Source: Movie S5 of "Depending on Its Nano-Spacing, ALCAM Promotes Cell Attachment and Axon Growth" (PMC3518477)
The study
The authors culture single cells from dorsal root ganglia of embryonic day 9 chicks on glass coated with different molecules, or on passivated gold nanodot patterns that present ALCAM at defined spacings. They measure cell attachment, axon growth and the behaviour of growth cones, the sensory tips of axons.

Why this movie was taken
It shows a growth cone on glass coated with poly-L-lysine (PLL), a widely used conventional substrate, for comparison with ALCAM-coated glass and ALCAM nanopatterns. Single panel, phase contrast, 63x objective, no fluorescent marker; no genetic or drug treatment is described. The axon enters from the bottom of the frame and ends in the growth cone. Filmed after 1 day in culture, one frame every 10 s for 1 h (361 frames). No clock or scale bar is visible in the two frames checked, and the pixel size is not given.

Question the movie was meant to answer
How do the position, shape and protrusions of a growth cone on PLL change, if at all, over the hour?

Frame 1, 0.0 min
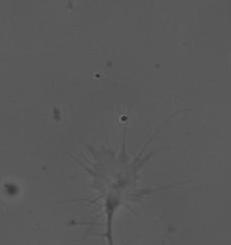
A chick sensory neuron has sent its axon onto polylysine-coated glass, where it ends in a broadly spread growth cone. The axon shaft, known to be packed with microtubules, widens into a dense wedge, probably the organelle-rich central domain where phase contrast is strongest. Beyond it lies a very thin, faint veil, the actin-rich lamellipodium, from which filopodia fan forward and sideways. Some are long, including a curved one ahead and to one side; another points straight ahead toward a small particle, though contact is not certain. The shaft also carries fine side processes, so protrusion is not confined to the tip.

In growth cones generally, actin polymerises at the leading edge and myosin helps draw it rearward. Adhesion receptors can couple that flow to the substrate, favouring protrusion and letting microtubules advance. Polylysine instead holds the negatively charged cell surface mainly by electrostatic attraction, without being a specific adhesion ligand like ALCAM. The hour tests whether such attachment supports advance, reshaping or mostly local protrusive activity. The wide, flat spread suggests extensive attachment now, but one frame cannot show whether the growth cone is advancing, paused or retracting.

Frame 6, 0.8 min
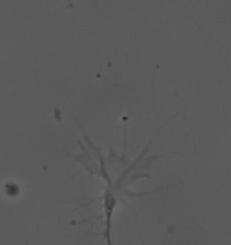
The growth cone is reorganising its periphery without moving forward. In under a minute the broad veil gives way to a fork of two thick, diverging arms with thinner sheets on their outer sides, while the dense wedge at the end of the axon narrows slightly but stays in place. The arm on the side of the long curved filopodium thickens first, as dense material ahead of the wedge stretches into it; the opposite arm sharpens last. The veil along the cone's flanks meanwhile draws inward, leaving concave edges, and a ragged remnant persists between the arms near the straight filopodium.

Probably actin bundles are coalescing and myosin is pulling the unsupported veil rearward, with microtubules or organelles perhaps entering the arms. Folded membrane could also darken them, and a slight focus shift makes fading of the finest filopodia unreliable. Polylysine evidently does not hold the veil in a fixed shape, so the wide spread seen earlier was not evidence of stable attachment.

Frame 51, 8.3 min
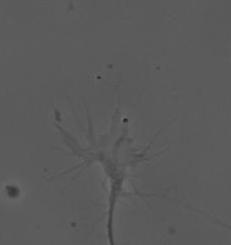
The growth cone is now advancing: its dense central domain has pushed into ground previously covered by thin veil, steadily for about 5 min, more slowly until 7 min, then with a fresh push in the last minute that leans toward one side. The core has covered about a third of its starting distance to the small particle ahead. Where the wedge sat at 0.8 min there is now a narrower, shaft-like axon, so the neuron is probably lengthening by the usual sequence of protrusion, engorgement with microtubules and organelles, then consolidation behind.

The fork proved transient. By 2 min its arms had broken up into a fan of filopodia and veil, which kept remodelling, so any microtubules that entered the arms did not commit them to becoming branches. Filopodia now reach farther ahead, one beside the elongated particle.

On the opposite flank, a side process grew a small fan-shaped swelling by 3.3 min, which travelled outward and split. The process lengthened with it, reaching the edge of the field by about 7 min, and is still long and thin. Its base has kept its place while the core moved past, so it is becoming a side process of the shaft. This resembles a travelling actin-rich swelling that extended a process without thickening it into a branch.

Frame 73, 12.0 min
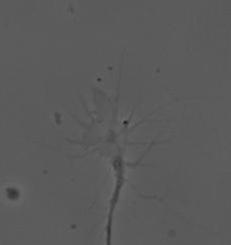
The growth cone is re-centring its advance. The lean seen at 8.3 min was provisional: within a minute the dense material on that side thinned, and the central domain now points straight ahead. Its tip is only a little farther forward than the leaning one was, so the steering changed more than the distance gained, while the axon behind is becoming a tapered shaft. Microtubules and organelles probably withdrew from the side and were redirected forward.

The periphery leads. A straight forward filopodium has lengthened well past the small particle, and a thin veil pushed ahead, with a fresh sheet appearing in the last minute. A faint dense patch within it may be arriving organelles or a ruffle. Filopodia that reached the elongated particle pulled away without displacing it, so any contact was not lasting.

A pale-centred rounded structure, visible by 10.8 min, persists in the core, perhaps a vacuole or folded membrane. The long flank process was prominent at 9–9.5 min and now shows clearly only as a short, kinked length beside the shaft. Its outer part has either withdrawn or become too faint to see, since very thin processes fade with small changes of focus.

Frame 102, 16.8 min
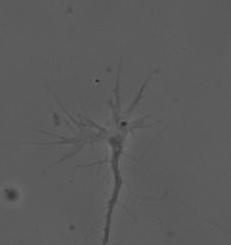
The neuron has converted another stretch of veil-covered ground into axon, then slowed to a creep. The dense central domain barely moved until about 12.8 min, surged forward by 14.3 min, and its front has gained little since; the core has now covered about three-quarters of its starting distance to the small particle. It occupies about where the faint dense patch lay at 12 min, which favours that patch marking a site of organelle entry, though a ruffle remains possible. Behind it the former bulb has narrowed to shaft, consistent with microtubules being bundled as the axon consolidates.

The periphery cycles faster. The broad forward sheet broke down early; smaller veil lobes appeared near the small particle around 14.3 and 16 min, each soon collapsing, and thickened filopodial bundles now remain, probably as actin flow and myosin gather unsupported membrane. A stout sideways process at 13.7 min frayed into a fan without becoming a branch. Filopodia now favour that side, yet the core did not follow. One forward filopodium overlaps a distant dot; contact is unproven. On the opposite flank the long shaft process was again visible along its length at 12.2–13 min, and a kinked piece persists beside the consolidated axon. Polylysine thus permits stepwise advance despite unstable protrusions.

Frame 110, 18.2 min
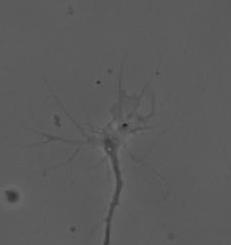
The growth cone is still paused, but its core is being drawn sideways while new veil forms on the other side. Since 16.8 min the dense central domain has swung toward the filopodia-rich flank, gaining almost no forward ground. The last stretch of axon tilts with it about a bend in the shaft that stays put, so the consolidated axon is probably held there while the tip remains mobile. Attached filopodia may be pulling the core over, or organelles may be shifting within it. Either way, the core has now followed that side, after a lag.

Meanwhile, the stout oblique filopodium beyond the small particle thinned, and from about 17.3 min a veil lobe spread nearby. By 18 min it spanned the gap between forward filopodia, and it now has ragged, concave edges, suggesting retraction between its ribs. A pale, phase-bright spot is now clear in the core, perhaps a vacuole. Protrusion and core position are thus only loosely coupled here.

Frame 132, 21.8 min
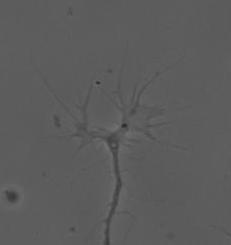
The growth cone is almost stationary, gaining only a little ground, but it has split its effort between two flanks and briefly tested one as a branch. The sideways swing reported at 18.2 min proved temporary: by 18.8 min the last stretch of axon had largely straightened, and the vacuole-like spot has stayed near the axon's end since.

The forward veil collapsed by 19.3 min, leaving a stout forward filopodium that was very long at 20 min and then thinned as a new veil spread beside it for about a minute. On the flank near the elongated particle, filopodia converged on one stalk. Dense material ran from the core into it, making a thick, curved arm by 20.7–21.2 min. Actin bundling probably began this, with microtubules or organelles perhaps following, though folded membrane could look similar. By 21.8 min the arm had thinned and frayed into a small fan, while the opposite flank rebuilt its own spray of filopodia. A process from each side now points to a second small particle, farther ahead, so the two flanks nearly meet there.

The smooth, concave edges between core and arms suggest membrane under tension between attachment sites. Polylysine supports both sides, but neither has yet captured the core.

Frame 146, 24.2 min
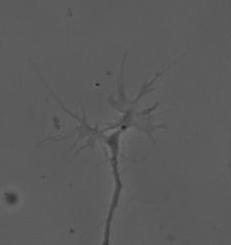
The growth cone is still almost stationary, but its two flanks have become linked by a strand that is being drawn back toward the core. The link forms where a process from each flank reaches the second, farther particle at 21.8–22.2 min. By 22.3 min the two run together as one arch; it leaves the particle, which does not move, and sinks toward the core, straightening into a strand by about 23.3 min and narrowing the enclosed gap to a slit. Joined filopodia pulled inward by retrograde actin flow or myosin tension would explain this, though phase contrast cannot show whether their membranes fused or only lie together.

Each flank keeps remodelling: the fan near the elongated particle spreads, then regrows long filopodia. Opposite, a sharply angled process ends at the distant dot by 22.3 min, then swings into line as thick bundles running to it, as if that end were held; by 24.2 min a small veil lobe has formed ahead. Dense material now extends beyond the dark spot next to the core, which is the small particle the growth cone faced at 0 min. This may be organelles beginning to enter that side, or folded membrane. The vacuole-like spot has faded from view by 23.8 min, so it may have collapsed or moved out of focus.

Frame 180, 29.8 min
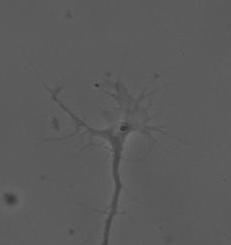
The growth cone is creeping up to the dark spot while it absorbs the linking strand and again invests in the arm near the elongated particle. The slit narrows at 25.2 min and closes by 26 min, leaving the core continuous with the material beside the spot. A second fine strand grows across the same flanks by 27.2 min, lies closer to the core by 28.8 min and is gone by 29.8 min. This repetition strengthens the case for actin-myosin tension gathering peripheral membrane inward, though filopodial sliding remains possible.

The fan reaches the elongated particle around 26 min, then collapses, and one process outlasts it. By 29.8 min a smooth, tapered arm with a small forked tip runs from the widened core, perhaps with microtubules entering it; the earlier arm's fraying makes commitment uncertain. The opposite flank keeps a thin veil with short filopodia, so the two sides hold different structures. Dense material gathers just beyond the spot at 28.3–29.2 min, and the core then widens around it. The spot itself keeps its position relative to other debris, so the growth cone is engulfing or overriding a particle fixed to the glass. Fine processes also sprout from the older shaft, which evidently retains protrusive ability.

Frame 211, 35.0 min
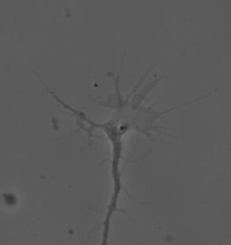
The growth cone is creeping rather than stopped: its core edges alongside the dark spot, gaining only a small part of its starting distance in 5 min, while its periphery repeatedly builds and dismantles protrusions. The arm near the elongated particle has outlasted the earlier one, which frayed within about a minute, but its base has thinned rather than engorged. It now carries a knot of dense material and small looping side processes, so it looks like a persistent actin-rich process, perhaps holding a few microtubules, rather than an established branch.

Another link forms between the flanks. At 31.5–31.8 min filopodia from the arm and the forward side arch toward each other, and by 32 min a bent filopodium joins them. A thin veil then fills in along the arm, and by 32.8–33.3 min only a strand near the core remains, beside a pale gap; the strand is gone by 35 min, with soft focus at 34.2 min hiding its final loss. Here filopodia come first and veil second, so joined filopodia as well as a retracting membrane edge contribute.

Long straight filopodia then spread ahead and toward the opposite flank, replacing its shorter, ragged processes. Polylysine evidently permits vigorous exploration, but protrusion alone is moving the core only slowly.

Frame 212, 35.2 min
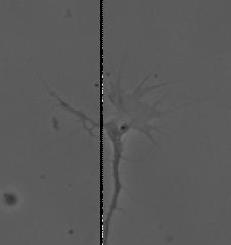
The growth cone has barely changed in these 10 s: its core remains beside the dark spot and the axon shaft keeps its width and bends. Only the periphery has been rearranged. The stout forward filopodium has largely lost its density, and a faint veil with finer ribs now occupies the forward and opposite side. One filopodium there ends in a more sideways course, either bent or replaced by a neighbour, as expected if actin bundles are loosening and regrowing while membrane fills between them.

The arm near the elongated particle persists with its looping side processes. The knot seen partway along it at 35 min is no longer there, and a dense stretch now lies farther out, toward the tip. The material may have moved along the arm or dispersed while another part bunched. A black line across the frame hides the arm's base, so engorgement there cannot be judged.

Filopodia and thin veil therefore turn over within one frame interval. The amount of change is typical for this growth cone over 10 s, so nothing here requires a gap in the recording.

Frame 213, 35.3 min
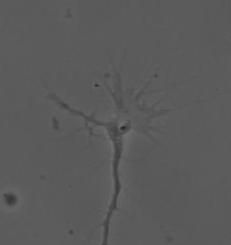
The growth cone is still beside the dark spot, with the shaft's bends in place, and the neuron keeps a substantial arm toward the elongated particle. The arm's base, now unobscured, runs into the core as a smooth, dense process, thicker than its thinned state at 35 min suggested. This makes entry of microtubules or organelles more plausible, though bundled actin or folded membrane could look the same. The dense stretch near its tip persists from the previous frame, so material has gathered there rather than only dispersing. The looped side processes have partly opened into finer strands, and a short spike has appeared on the arm's other side.

Ahead, a denser bundle stands within the faint veil, while the opposite flank carries straighter filopodia, one very long, probably through actin bundling and regrowth. The overall change is ordinary for 10 s in this growth cone, so its filopodia and veil are simply remodelling fast while core and shaft hold still.

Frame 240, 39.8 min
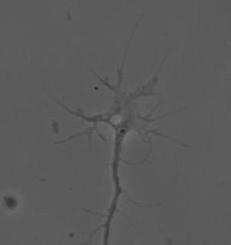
The growth cone is now moving past the dark spot while it draws material back from the arm near the elongated particle. The wedge of core that lay behind the spot narrows to about half its width between 36 and 39 min, becoming uniform shaft up to the spot, and by 39.8 min dense material lies just beyond it. Microtubules and organelles have probably shifted forward, with the axon consolidating behind them.

The arm's base thins by 36 min, weakening my case at 35.3 min that its thickness marked microtubule entry. The dense stretch near its tip then shifts coreward in fits, leaving a fine filament beyond it, as expected if actin flow and myosin haul bundled actin or membrane inward. The arm thickens again between that material and the core, so some of it probably fed the shortened base. From about 37.7 min a pale area becomes distinct at the arm's root, and by 39.8 min it is rounded and ringed by two roots and the forward membrane. It may be a gap in the membrane or a vacuole.

Ahead, the veil spreads and holds a dense patch at 36.3–38 min, perhaps a ruffle or a brief entry of organelles; by 39.8 min the veil has yielded to separate thickened processes, and one forward filopodium is very long. The shaft sprouts longer side filopodia, so exploration extends behind the tip.

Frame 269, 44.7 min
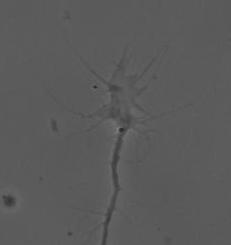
The growth cone now holds its core just beyond the dark spot, with smooth axon behind, and it has dismantled the arm near the elongated particle. From about 40.7 min a dense, rounded body sits immediately ahead of the spot and hardly moves until 43.5 min, so this step forward has been kept. The pale area at the arm's root shrinks and is gone by 41.5 min as the two roots become one straight, thick process, which favours a membrane gap over a vacuole. The arm then shortens by 42.3 min, slumps into a broad, ragged mass by 43 min, and by 44.7 min leaves only fine filopodia outside a dense patch next to the core. Loss of distal attachment with actomyosin contraction would explain this; the arm was persistent but never a committed branch.

Ahead, the veil refills, and from 43.8 min a dense ridge runs along its edge, ending in a knot at the base of a long filopodium near the second particle. This could be organelles and microtubules starting forward again, or merely bunched actin and membrane: a similar dense edge at 41.5 min did not last. The shaft keeps its bends while several side filopodia fade.

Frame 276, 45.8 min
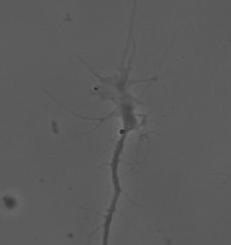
The growth cone is pressing farther forward: its dense core, already beyond the dark spot, is spreading into the forward veil. The broad veil narrows from 44.8 min, and by 45.3 min a continuous dense column links the core to the forward knot. Its front half then thins, leaving a compact body ahead of the spot and the knot partly separate at the base of the forward filopodia. This favours organelles and microtubules starting forward over merely bunched membrane, though actomyosin squeezing the veil inward could also have concentrated this material. No new shaft has consolidated beyond the spot yet, so lasting advance is unproven.

Protrusion is now more polarised. Straight forward filopodia reach much farther ahead, while the flank near the elongated particle is reduced mainly to one long, curved filopodium. A faint veil is also spreading toward the second particle from 45.5 min. The opposite flank has gathered into short, looped processes, and one filopodium again ends at the distant dot. The dark spot stays fixed relative to other debris as the core moves on, as expected of a particle stuck to the glass.

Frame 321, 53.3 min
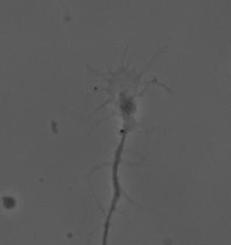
The growth cone advances again, then starts to slip: its dense core moves away from the dark spot until about 51.7 min, at somewhat over half its opening pace, and has drawn back slightly by 53.3 min. The forward knot stands apart at 47 min and is no longer distinct at 48.3. By 49.7 min a dense stalk reaches forward from a rounded body, as if microtubules and organelles were probing ahead, but it does not persist, and the core compacts behind it. By 50.8 min a narrow, shaft-like neck links spot and core, as expected when membrane draws in around bundled microtubules. At 53.3 min this neck is paler and broader, so consolidation looks incomplete, though softer focus may contribute.

Long filopodia arise and are lost within minutes: one curving far ahead on the former arm's side from 49.7 min is gone by 53.3 min, leaving a short, ragged fan. On the opposite flank, a filopodium kinks at the distant dot at 51.2 min. Within 20 s a thick forward process swings sideways across the same dot, and by 52 min a long process is bent there, then shortens. A local attachment would produce such a fixed kink. The dot was already on the glass at 0 min, so it is debris rather than a membrane remnant. Side filopodia on the shaft peak around 52 min.

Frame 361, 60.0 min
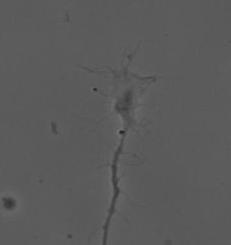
The growth cone ends the hour with almost no further gain: its dense core continues to slip back toward the dark spot until 55.5 min, losing most of what it had gained since 46 min, then pushes forward and elongates through 58.8 min, before broadening into an uneven, two-lobed body. The core is thus still mobile, probably as actomyosin tension pulls organelles and microtubules back and weaker resistance later lets them re-enter the veil. The neck remains pale and splayed at 60 min, so no new shaft has consolidated there.

Long oblique filopodia at 54.5 min give way to forward bundles, a brief veil, then mainly sideways processes. On the opposite flank, processes keep reaching the distant dot, at 53.8, 55.2–55.5 and through most of 56.2–60 min, and two converge there by 57.8 min, which strengthens the case for local attachment. A filopodium also meets the second particle repeatedly without displacing it, though contact is unproven.

Over the hour, polylysine supported a net advance of nearly half the frame height: fast at first, then a long creep up to and past the dark spot, then a smaller step that partly slipped. Shape and protrusions changed continually, and no side arm became a lasting branch.

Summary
A growth cone moves when actin-driven protrusion explores, adhesion resists rearward pull, and microtubules and organelles enter and become new shaft; none of these molecules was labelled here. On polylysine, this chick sensory neuron advanced unevenly. Until about 17 min its dense core moved quickly into veil-covered ground, narrowing into axon behind. From about 17 to 36 min it crept at roughly a fifth of that pace toward a small particle that had lain ahead at 0 min (the later "dark spot"), while its periphery rebuilt constantly: veils retracted, filopodia bundled, and strands linking the two flanks were drawn inward. From 36 to 41 min the core passed the particle and the wedge behind it narrowed to shaft. An arm toward the elongated particle, established by about 28–30 min, collapsed by 43–44.7 min. Dense material moved on to about 51.7 min, slipped back until 55.5 min, and recovered.

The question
All three changed. Corrected for field drift, the core advanced by nearly half the frame height. More than half of that came before 17 min, about a quarter between 17 and 41 min, and about a sixth afterwards, so the middle of the hour was slow but not a true pause. Its shape went from broad veil, to radiating processes, to a lopsided cone with a long arm, to a narrower, two-lobed core. Protrusions turned over within minutes or less; no side arm became a lasting branch.

The movie answers this clearly for one growth cone, though only in relative distances, without a scale. It only partly serves the wider comparison. Single growth cones on PLL/ALCAM (Movie S4) and on a 54 nm ALCAM pattern (Movie S1) also advance and remodel, but with no scale and one cell each, they cannot show what polylysine or ALCAM causes.

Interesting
1. The core slowed before it reached a particle fixed to the glass, widened around it, then passed it. The particle may have trapped adhesion or obstructed entry, but slowing began while the core was still short of it, so coincidence is equally plausible. Confidence is high for the order, low for cause. Placing similar beads ahead of many growth cones would test this.

2. Processes repeatedly ended, kinked or converged at one distant dot, at 16.8, 22.3–24, 45.8, 51–53 and most of 54–60 min. The dot was already present at 0 min, so it is probably debris that offers local adhesion. Confidence is high for repeated overlap, moderate for attachment, because processes kept a kink there. Interference reflection microscopy and patterned dots could test contact.

3. Three times, at about 22, 27 and 32 min, a filopodial strand joined the two flanks and was then drawn toward the core. Actomyosin tension on joined filopodia would explain this. Confidence is high for the sequence at 22 min, moderate for the others, low for mechanism. Imaging actin and membrane, with blebbistatin to reduce myosin activity, would test it. The long arm, by contrast, need not have held the core back, since the core passed the particle while the arm was still present.

